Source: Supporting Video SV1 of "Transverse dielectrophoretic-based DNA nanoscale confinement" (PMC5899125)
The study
The authors build a flow cell from two surfaces coated with transparent conductor (indium tin oxide), held 30 µm apart by double-sided tape. The bottom surface carries nanogrooves or nanopits etched in an insulating silicon nitride layer. They apply an alternating voltage (about 2 V peak to peak) between top and bottom and test how the resulting dielectrophoretic force, which depends on frequency, acts on single DNA molecules. There are no cells.

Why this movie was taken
It is the example for the nanogroove device, cited in the text for 300-nm grooves. The sample is purified lambda-phage DNA (48.5 kbp) in 1x TBE buffer, stained with the fluorescent dye YOYO-1, so bright signal is DNA. It is a single greyscale fluorescence view through a 100x oil objective; for the matching still images, focus is on the grooved surface. The grooves themselves are not labelled. Frame interval, scale, and the exact times of field or frequency changes are not given.

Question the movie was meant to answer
Do the position, shape and motion of the DNA molecules change as the alternating field is applied and its frequency varied, and if so, how?

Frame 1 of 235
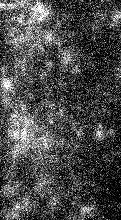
Lambda DNA molecules are here probably loose random coils drifting in buffer, not yet gathered at the grooved floor. YOYO-1 slots between the base pairs, so each molecule glows along its length. The frame shows hazy, rounded patches of differing size and brightness, with no lines or shared orientation that would betray the grooves. Most patches are blurred, as expected for coils above the focal plane within a 30 µm deep chamber; the few tighter spots may be molecules near the surface.

From other work, a 48.5-kbp duplex is about 16 µm long if pulled straight, somewhat longer with dye bound, but thermal motion crumples it into a coil roughly a micrometre across. Its phosphate backbone is strongly negative and holds a cloud of mobile counterions. An alternating field pushes that cloud back and forth, making the molecule an induced dipole. Where insulating nitride squeezes the field into the grooves, the steep gradient can pull such a dipole in or push it away, depending on how well the ions follow each frequency.

The experiment tests whether this force can overcome diffusion, collecting, confining or stretching the coils. One frame cannot show motion or whether the field is on, but nothing here indicates trapping.

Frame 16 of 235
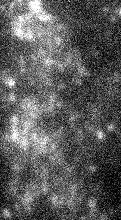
The DNA still behaves like free coils wandering by thermal motion, with no sign that a dielectrophoretic force is collecting or aligning it. The diffuse patches change shape and merge, mostly each in its own way, although the field as a whole also creeps slightly toward the upper cluster, by less than the width of a compact spot, probably a weak buffer flow. Near the top the patches gather into a brighter, curved cluster, probably several coils overlapping at different depths or drifting toward focus. The reduced grain since frame 1 comes from averaging of successive frames, so the clearer patches need not mean more DNA.

Two compact spots, one at each side, stay within about their own width while the haze around them rearranges. These molecules are probably near the floor, slowed by the wall or partly stuck to it. Beside the right-hand one, a faint neighbour first joins it in a short slanted streak, then appears as a separate spot. That could be two coils passing, or one molecule briefly extended with DNA bunched at each end. Because the extension is local and short-lived, ordinary fluctuation explains it without a field.

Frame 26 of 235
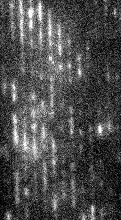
The DNA has now been captured by the nanogrooves, most likely because the field came on at a frequency giving positive dielectrophoresis, which pulls the polarised molecules toward the concentrated field there. Faint streaks appear by about frame 19, evenly spaced parallel lines are clear by frame 21, and then the lines sharpen and lengthen while the haze between them empties.

The lines fill roughly the footprint of the earlier clouds, and their staggered ends follow the upper cluster's outline, so the DNA was mostly drawn in from just above rather than gathered from afar. A 300-nm groove is narrower than a relaxed coil, so a captured molecule probably spreads along it: the left-hand spot and its neighbour below become one streak. Touching lines may hold several molecules, so line length is not single-molecule extension.

Refocusing alone is unlikely, because compact spots were already visible beforehand. The right-hand spot stays put and lengthens only slightly, consistent with partial sticking.

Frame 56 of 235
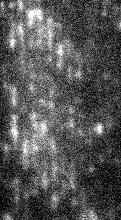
The grooves hold the DNA firmly through about frame 50, loosen it at 51, and lose it at about 55. During the hold, molecules barely cross between grooves but still shift along them: beside the upper cluster, a streak and the spot below it join into one line with a thin middle and a bright lower end. Trapping is therefore strong across a groove and weak along it. A hazy patch near that line sharpens onto the grooves by frame 41, suggesting late capture.

From frame 51 the lines widen but stay parallel, then by 56 most have become rounded patches and haze refills the gaps. Two steps suggest that the attraction was first weakened, through voltage or frequency, and then removed or made too weak, letting coils recoil entropically and diffuse. A slight focus change could also explain the first step. Active repulsion is possible, but the DNA remains near its former lines, so thermal escape suffices. The right-hand spot rounds up in place, becoming about half again as wide across the groove and slightly shorter along it, which argues against simple defocus. Some streaks persist, notably at left, partly because each displayed frame carries over earlier ones, so release may be more complete than it looks.

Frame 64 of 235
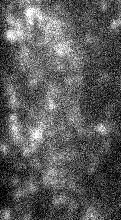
The DNA finishes escaping the grooves and returns to free, coiled behaviour, with the shape change fast and the spreading slow. Below the upper cluster, the streak with a bright upper end still has a thin tail at frame 57. By frame 59 the tail is gone and a rounded patch remains near the bright end, as expected if a stretched molecule recoils entropically once the confining force drops. Because successive frames are averaged, the last of the tail may be a leftover of the trapped state, so the recoil was probably quicker than this. The patch then broadens through frame 64, probably as the coil diffuses laterally and out of focus.

Confinement across the grooves is lost too. Two neighbours at upper left merge sideways, and DNA at lower left forms a curved arc spanning several former lines, probably overlapping coils, which then partly breaks up. The persistent left streaks bend as well, so slow escape now fits better than firm sticking. Even the right-hand spot becomes round, dims and shifts slightly by frame 64, weakening my sticking interpretation. The DNA stays near its former sites, so diffusion suffices without active repulsion.

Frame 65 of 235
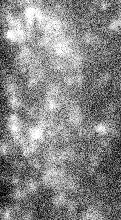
The DNA does not visibly change over this single frame: the coils remain released and untrapped. The merged pair at upper left, the arc at lower left, the bending left-hand streaks and the right-hand spot all keep their places and outlines, and no parallel lines reappear to suggest that attraction into the grooves has resumed.

The whole field brightens at once, and by almost the same amount everywhere, in the gaps as much as on the DNA, while the grain strengthens. More dye binding, more DNA or stronger excitation would brighten the molecules more than the gaps, so this is probably a brief extra background light or a camera offset rather than a DNA response. Brightness therefore cannot be compared across this step, while position and shape still can.

Because each displayed frame carries over much of the previous ones, the stillness of the patches over one frame says little about how fast a coil diffuses.

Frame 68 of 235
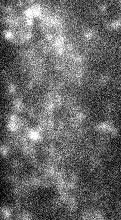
The DNA goes on diffusing as free, fluctuating coils, with no sign that the grooves are pulling it back in. The clearest evidence is the right-hand spot, which spreads from a compact patch at frame 65 into a slanted sideways streak by frame 66 and stays extended through frame 68. This lies largely across the former groove lines, so groove confinement cannot explain it. It is probably one coil stretched by thermal motion or a second molecule drifting alongside, possibly with one end still held at the surface.

Elsewhere, the merged pair at upper left resolves into a tight spot beside fainter haze, and a weak patch near the upper right sharpens into a spot. The arc at lower left fades while its bright upper end stays compact. This mix of sharpening and fading fits coils moving independently in and out of focus. The added background of frame 65 dies away over these frames, as a single bright exposure would when successive frames are averaged, so the dimming is not loss of DNA or dye, though it may exaggerate the compactness of the spots.

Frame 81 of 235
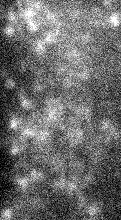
The DNA is still free of the grooves, and coils keep changing shape and drifting largely independently, as expected when thermal motion dominates. On top of this wandering, the coils share a slow creep, mostly along the former groove direction toward the upper cluster, at about one hundredth of a groove spacing per frame, probably a weak buffer flow.

The brightest patch, left of centre, stays compact through frame 77, develops a second lobe beside it by frame 79, and is two dimmer, broader patches by frame 81. It was probably two overlapping molecules drifting apart, although one coil opening sideways could look similar. Its left-hand neighbour does the reverse, stretching roughly along the former groove direction around frame 70 and rounding up by frame 81.

The right-hand molecule contracts from its sideways streak by about frame 75, then spreads and fades. Such reversible stretching, and its shift by about a groove spacing since release, fit a fluctuating coil, so my earlier suggestion that it was stuck now looks unlikely.

In the lower part, a faint arch of DNA breaks into separate patches, while a molecule at upper right becomes compact and bright, probably by drifting into focus. No evenly spaced lines return, so nothing indicates renewed trapping.

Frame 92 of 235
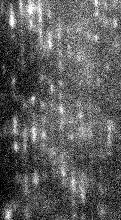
The grooves capture the DNA a second time, probably because the field was switched back on or its frequency returned to a range where polarised DNA is attracted. Coils wander freely through frame 88, narrow streaks appear at left by frame 90, and evenly spaced parallel lines run across much of the field by frame 92. This onset takes only a few frames, like the first. The loss of alignment at the earlier release was just as quick, so speed alone does not separate a driven pull from thermal escape; the difference is that capture gathers DNA onto fixed lines, while release lets it round up and spread.

Molecules drop into whichever groove lies nearest: a slanting band of haze in the lower part becomes a staircase of short parallel lines. Left of centre, a broad patch at frame 90 resolves into neighbouring lines, either several overlapping coils separated or one coil straddling grooves. The right-hand molecule now lies along a groove too, further evidence against permanent sticking.

Haze remains at centre right, probably coils too high to be caught yet. Recapture after release supports reversible, field-controlled trapping, though the frames do not show the voltage.

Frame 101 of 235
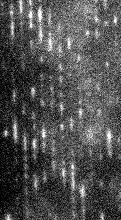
The grooves complete the recapture quickly and then hold the DNA: most blurred molecules tighten onto evenly spaced lines by about frame 97, with only small shifts afterward. The left-hand streak and the spot below it become one line by frame 95, probably two molecules meeting or one redistributing its DNA. Toward the upper right, haze gives way to several short, sharp marks, which suggests late arrivals.

Movement is again mainly along the grooves. Two neighbours left of centre separate lengthwise, one sliding down its groove while the other stays, so two molecules now seem likelier than one coil straddling both. Another spot above them moves the opposite way, arguing against bulk flow and fitting diffusion or relaxation within a groove.

The right-hand molecule gathers brightness at its upper end while keeping a thinner tail, so trapping does not stretch DNA uniformly. A round, hazy patch at centre right remains uncaptured, probably a coil too high for the short-ranged field gradient.

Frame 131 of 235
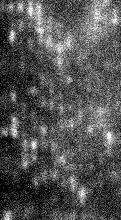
The grooves hold the DNA through about frame 128, then release it a second time, with most molecules blurring and broadening by frame 131. The hold lasts roughly as long as the first, so the field was probably being cycled deliberately. Throughout it, molecules wander sideways by only about a twentieth of a groove spacing, but two to four times farther along their grooves.

Capture continued slowly during the hold. Below the upper cluster, haze beside a groove around frame 116 becomes a tight spot on that line by frame 121. The hazy patch at centre right also fades as a sharp spot appears there by frame 126, so that coil probably diffused down into range.

The right-hand molecule keeps its bright upper end and thin tail throughout the hold. On release the tail mostly disappears and a rounded patch remains at the bright end, as expected if the coil recoils entropically toward its denser part. Elsewhere, neighbouring lines in the upper cluster merge into a continuous hazy band along their former ends. With the DNA still near its release sites, escape by diffusion remains sufficient; repulsion is not required.

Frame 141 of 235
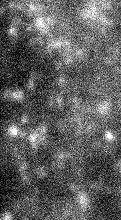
The DNA completes its second release, and coils again diffuse freely. The last groove-aligned streaks are gone by about frame 134, whereas the rounded patches rearrange slowly through frame 141, repeating the fast recoil and slow spreading of the first release.

The left-hand streak comes apart: its upper part loosens and drifts away diagonally as a faint separate patch, while its lower part rounds into a bright spot, apparently joined by a small neighbour from across the former groove line. This favours two molecules sharing that groove over one redistributing its DNA. Just beside it, two more patches meet in a slanted oblong, probably overlapping coils. The right-hand molecule loses its tail and becomes round, about twice as wide across the groove as when held, as expected for recoil. Yet its centre stays put while most neighbours wander, so it may be held at one point.

In the upper cluster, the band breaks into broad patches. The haze at centre right gathers into a rounded patch apart from the nearby spot, so my suggestion that this coil had been captured is now doubtful. The coils again share a slow creep toward the upper cluster along the groove direction, too small and too uniform to be repulsion from the grooves and probably a weak buffer flow.

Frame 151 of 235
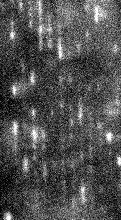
The grooves capture the DNA a third time, probably because the field returned to an attractive setting. Coils still drift freely through about frame 146, a patch in the upper cluster narrows along the groove direction by frame 148, streaks are clear at 149, and sharp parallel lines span much of the field by 151. The free interval was shorter than the last one, so switching was probably manual or irregular, yet the onset is just as fast.

Capture looks piecemeal. A round patch at left and another at upper right each become a thin line with haze left beside it. Probably some segments of the coil have entered the groove while the rest still lies outside, although a second, higher molecule could look similar.

The centre-right molecule, compact at frame 144, spreads into haze before onset and remains uncaptured, fitting a short-ranged pull. The right-hand molecule stays compact, lengthening little, so attraction does not immediately stretch every coil.

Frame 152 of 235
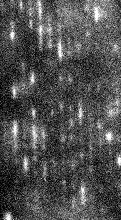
The grooves hold the newly captured DNA, and over this single frame the lines appear to tighten only slightly. The clearest case is the bright molecule left of centre in the lower half. Its DNA lengthens along its groove, while the rounded haze beside it narrows into a fainter streak on the neighbouring line. This could be one coil straddling two grooves as its segments are pulled into both, or two overlapping molecules settling separately. Higher up at left, the haze beside a captured line also thins, which fits loose segments still being drawn in. Both changes are small, and because each displayed frame carries over earlier ones, part of the tightening is only the fading image of the untrapped state.

Most other lines keep their places and lengths, so the main capture step was largely over by frame 151. The compact right-hand molecules stay compact, and the centre-right haze remains untrapped, so the pull still appears to reach only DNA close to the grooved floor.

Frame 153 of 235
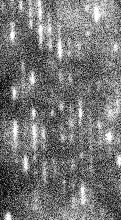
The grooves keep holding the captured DNA, and over this single frame no molecule clearly moves, joins or escapes. The parallel lines in the upper cluster and at left keep their places and nearly their lengths. The two neighbouring lines left of centre in the lower half stay separate, and the right-hand molecules remain compact. A streak at upper left looks slightly more continuous and the haze beside a captured line lower down a little thinner. Both would fit loose segments still settling into grooves, but neither clearly exceeds the noise.

The whole field brightens and turns grainier by nearly the same amount everywhere, gaps included, as at frame 65. That step came while the DNA was free and this one while it is trapped, so the brightening is probably a brief extra background light or camera offset, unrelated to capture. The centre-right haze is still uncaptured, so it gives no sign that the pull reaches higher as the hold continues.

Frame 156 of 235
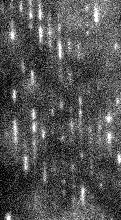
The grooves keep their captured DNA and now probably take in a late arrival. The broad centre-right haze of frame 153 draws together at frame 154 and is a compact, bright spot by frame 156, on about the same line as the right-hand molecule just below it. A coil diffusing down until the short-ranged pull caught it would look like this, so that haze no longer counts as uncaptured. The spot is still rounded rather than streak-like, however, and an earlier sharpening here proved doubtful, so drift into focus remains possible.

Held molecules also redistribute along their grooves. Left of centre in the lower half, one evenly bright streak becomes a dense upper end with a thin lower tail, while its neighbour contracts to a short spot. The two stay on separate lines, which favours two molecules over one straddling coil. The right-hand molecule lengthens slightly along its groove. Contraction and extension under the same hold suggest thermal fluctuation within grooves. The extra background of frame 153 fades by a nearly constant fraction per frame, as one bright exposure would in averaged frames, so the dimming is not loss of DNA signal.

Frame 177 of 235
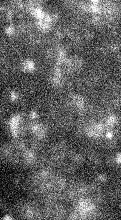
The grooves hold the DNA through about frame 167, then release it a third time: lines widen from 168, blur by 170 and are rounded patches and haze by 177. This hold was shorter than the first two, so the field was probably cycled irregularly, yet the end state looks the same. Alignment fades over several frames, more gradually than at the second release, perhaps because the attraction was lowered in steps.

During the hold, molecules kept moving along their grooves. Below the upper cluster, a spot appears under the bright streak by about frame 160 and joins it into one long line by 167. After release, this line gives way to two hazy patches, so it probably held two molecules. At left, one short streak slides up its groove until level with its neighbour, and once lateral confinement ends the two blur into one patch, probably overlapping coils.

The centre-right spot stays put until 167, then spreads as the other molecules do, strengthening the case that it was captured. The molecule below it loses its tail and rounds up without leaving its place. The freed coils creep slowly together along the groove direction, as after earlier releases, which fits a weak buffer flow; nothing requires repulsion.

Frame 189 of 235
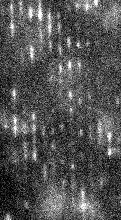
The grooves capture the DNA a fourth time, probably because the attractive field returned. Coils drift freely through frame 181, narrow along the groove direction at 183, form parallel lines by 185, and change little after 187. The isolated coil at upper left shows this best: it drifts as a round patch, then loses width and lengthens modestly, as expected if sideways confinement spreads its segments along one groove. The slanted upper band splits into neighbouring lines, while fainter haze becomes rows of short marks on successive grooves, either separate molecules or segments of straddling coils.

At right, a molecule wanders in from the edge and settles on the compact molecule's groove, with a fainter part reaching sideways toward the next groove from about frame 185, so it probably straddles the ridge between them. By 189 a faint thread links it to the compact molecule, so the two may be meeting end to end. The compact one's centre moved hardly more than a tenth of a groove spacing while free, reopening the possibility of partial sticking. Haze beside it yields only a thin streak, and a broad patch near the bottom stays untrapped, again suggesting a short-ranged pull.

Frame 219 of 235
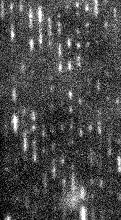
The grooves hold the DNA throughout, but one molecule now appears to cross between them. The molecule that wandered in at right extends its sideways part onto the neighbouring groove by frame 194. Above it, the formerly compact molecule stretches down their shared groove, so by 199 the two form a step: a thin thread along one groove, a short bridge, and a bright end in the next. The bridge lasts to about 214; by 219 the bright DNA lies in the new groove, leaving a faint streak behind. Probably the incomer straddled the ridge and passed its segments across, while the streak left behind is the other molecule, though one long coil remains possible and the field's edge hides part of the new groove. Trapping across grooves is therefore strong but not absolute. The formerly compact molecule's spreading shows that any sticking was partial or temporary.

Capture also continues: haze beside the left-hand streak becomes compact by 209, then disappears as that streak thickens and brightens by 214, probably a second coil joining it. Near the bottom, one streak separates lengthwise into two bright pieces, probably two molecules. The hazy coil beside them drifts across several grooves without being caught, consistent with it lying above the short-ranged pull.

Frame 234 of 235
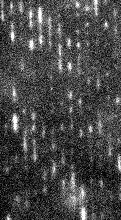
The grooves keep hold of the DNA to the end of this interval, so the fourth hold is already the longest, with no general loss of trapping. Captured molecules stay on their lines but keep changing length along them, as expected for thermal motion within a groove. Below the upper cluster, two bright pieces on one groove become linked from about frame 227 and nearly continuous by 234, while a short mark two grooves away spreads into a long, faint streak.

The faint streak left beside the right-hand molecule is not drawn across: it gathers into a compact spot at its lower end by frames 227–231, then extends slightly again. It therefore behaves like a separate molecule, as expected if it is the formerly compact one and only the incomer changed groove.

Nearby, a diffuse patch fades by about 229 without leaving a new spot, probably a coil drifting upward out of focus. The hazy coil near the bottom also remains untrapped, still consistent with a short-ranged pull.

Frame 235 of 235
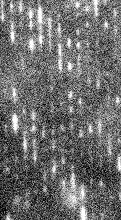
The grooves still hold the DNA as the movie ends, and over this single frame no molecule clearly moves, joins or escapes. Captured molecules keep their lines and nearly their lengths, the linked pieces below the upper cluster remain one line, and the hazy coil near the bottom stays untrapped. Small differences in the faintest streaks are within the noise. The whole field brightens and turns grainier by much the same amount everywhere, gaps included, as at frames 65 and 153, so this is again probably a brief extra background light or camera offset rather than a DNA response.

Across the movie, DNA is captured four times and released three times. Alignment appears and disappears within a few frames each way; capture confines coils to parallel lines with uneven stretching, while release brings quick rounding, then slow spreading. While free, the coils also creep slowly together along the grooves, and every capture stops this, so the hold resists both diffusion and a weak flow. This fits reversible positive dielectrophoresis opposed by diffusion and entropic recoil. Because voltage and frequency are not shown, the movie cannot tell whether the field was switched off or its frequency changed at each release, and nothing in it requires active repulsion.

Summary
Lambda DNA behaves here as a flexible charged polymer pulled between thermal motion and an attractive force at the grooved floor. The phosphate backbone's counterion cloud polarises in the alternating field. Field gradients at the grooves then probably pull the molecule in by positive dielectrophoresis, while diffusion and chain entropy oppose capture.

The coils drift freely at first. They enter the grooves at about frames 19–26, loosen slightly at 51 and lose alignment at about 55. Capture repeats at 90–97 (release from 129), 148–151 (release from 168, complete by 177) and 183–187, with the last hold continuing to frame 235. Successive frames are averaged, so the true switches are probably sharper than they look.

Each capture narrows coils onto evenly spaced parallel lines, with uneven lengthening. Sideways wander falls to about a fifth of its free value or less, while motion along the grooves roughly halves. On release, coils quickly round up, then spread slowly from nearly the same places. Free coils also share a slow creep along the groove direction, probably buffer flow, which stops in every hold. Some hazy coils, probably higher in the chamber, escape capture, suggesting a short-ranged pull.

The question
Partly answered. The DNA's position, shape and motion clearly change together and reversibly. Free coils are rounded and wander in all directions with only a weak common drift (frames 1, 65, 81, 141); captured ones are narrow, often elongated, aligned with the grooves and mobile mainly along them (frames 26, 101, 156, 235). Four captures and three releases make chance unlikely. Simple refocusing is unlikely too: untrapped haze lies beside sharp lines, and at the second release the right-hand molecule doubles in width across its groove while shortening along it.

The link to the field is inferred, because no frame shows voltage or frequency. The movie therefore cannot say whether release means field off or a frequency change, or which frequencies attract. Low-frequency electroosmotic flow near insulating constrictions can mimic dielectrophoresis in other devices [PMC8581963]; no circulating flow is seen here, but it is not excluded. There is no evidence that DNA is actively repelled.

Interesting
1. Captured DNA is distributed unevenly, and one molecule may be tethered. The right-hand molecule keeps a dense end and thin tail through frames 101–126, then rounds up, its centre moving only about a tenth of a groove spacing in the free intervals after 133 and 173. One end may be coiled, folded or temporarily stuck. Moderately sure of the pattern. Test: dilute DNA, end labels, a passivated surface and length measurements against voltage.

2. DNA may occasionally pass between grooves. At frames 185–219, a molecule straddles two grooves at right and its bright DNA ends up in the second, while a separate molecule stays behind. Low to moderate confidence, because the field's edge hides part of it. Test: two-colour DNA, counting crossings at different voltages and ridge widths.

3. The first release seems to come in two steps: lines widen at 51 while staying parallel, then vanish at 55. The attraction may have been lowered before it was lost, although a focus shift could contribute. Low confidence. Test: record voltage and frequency with each frame and measure line width against each.

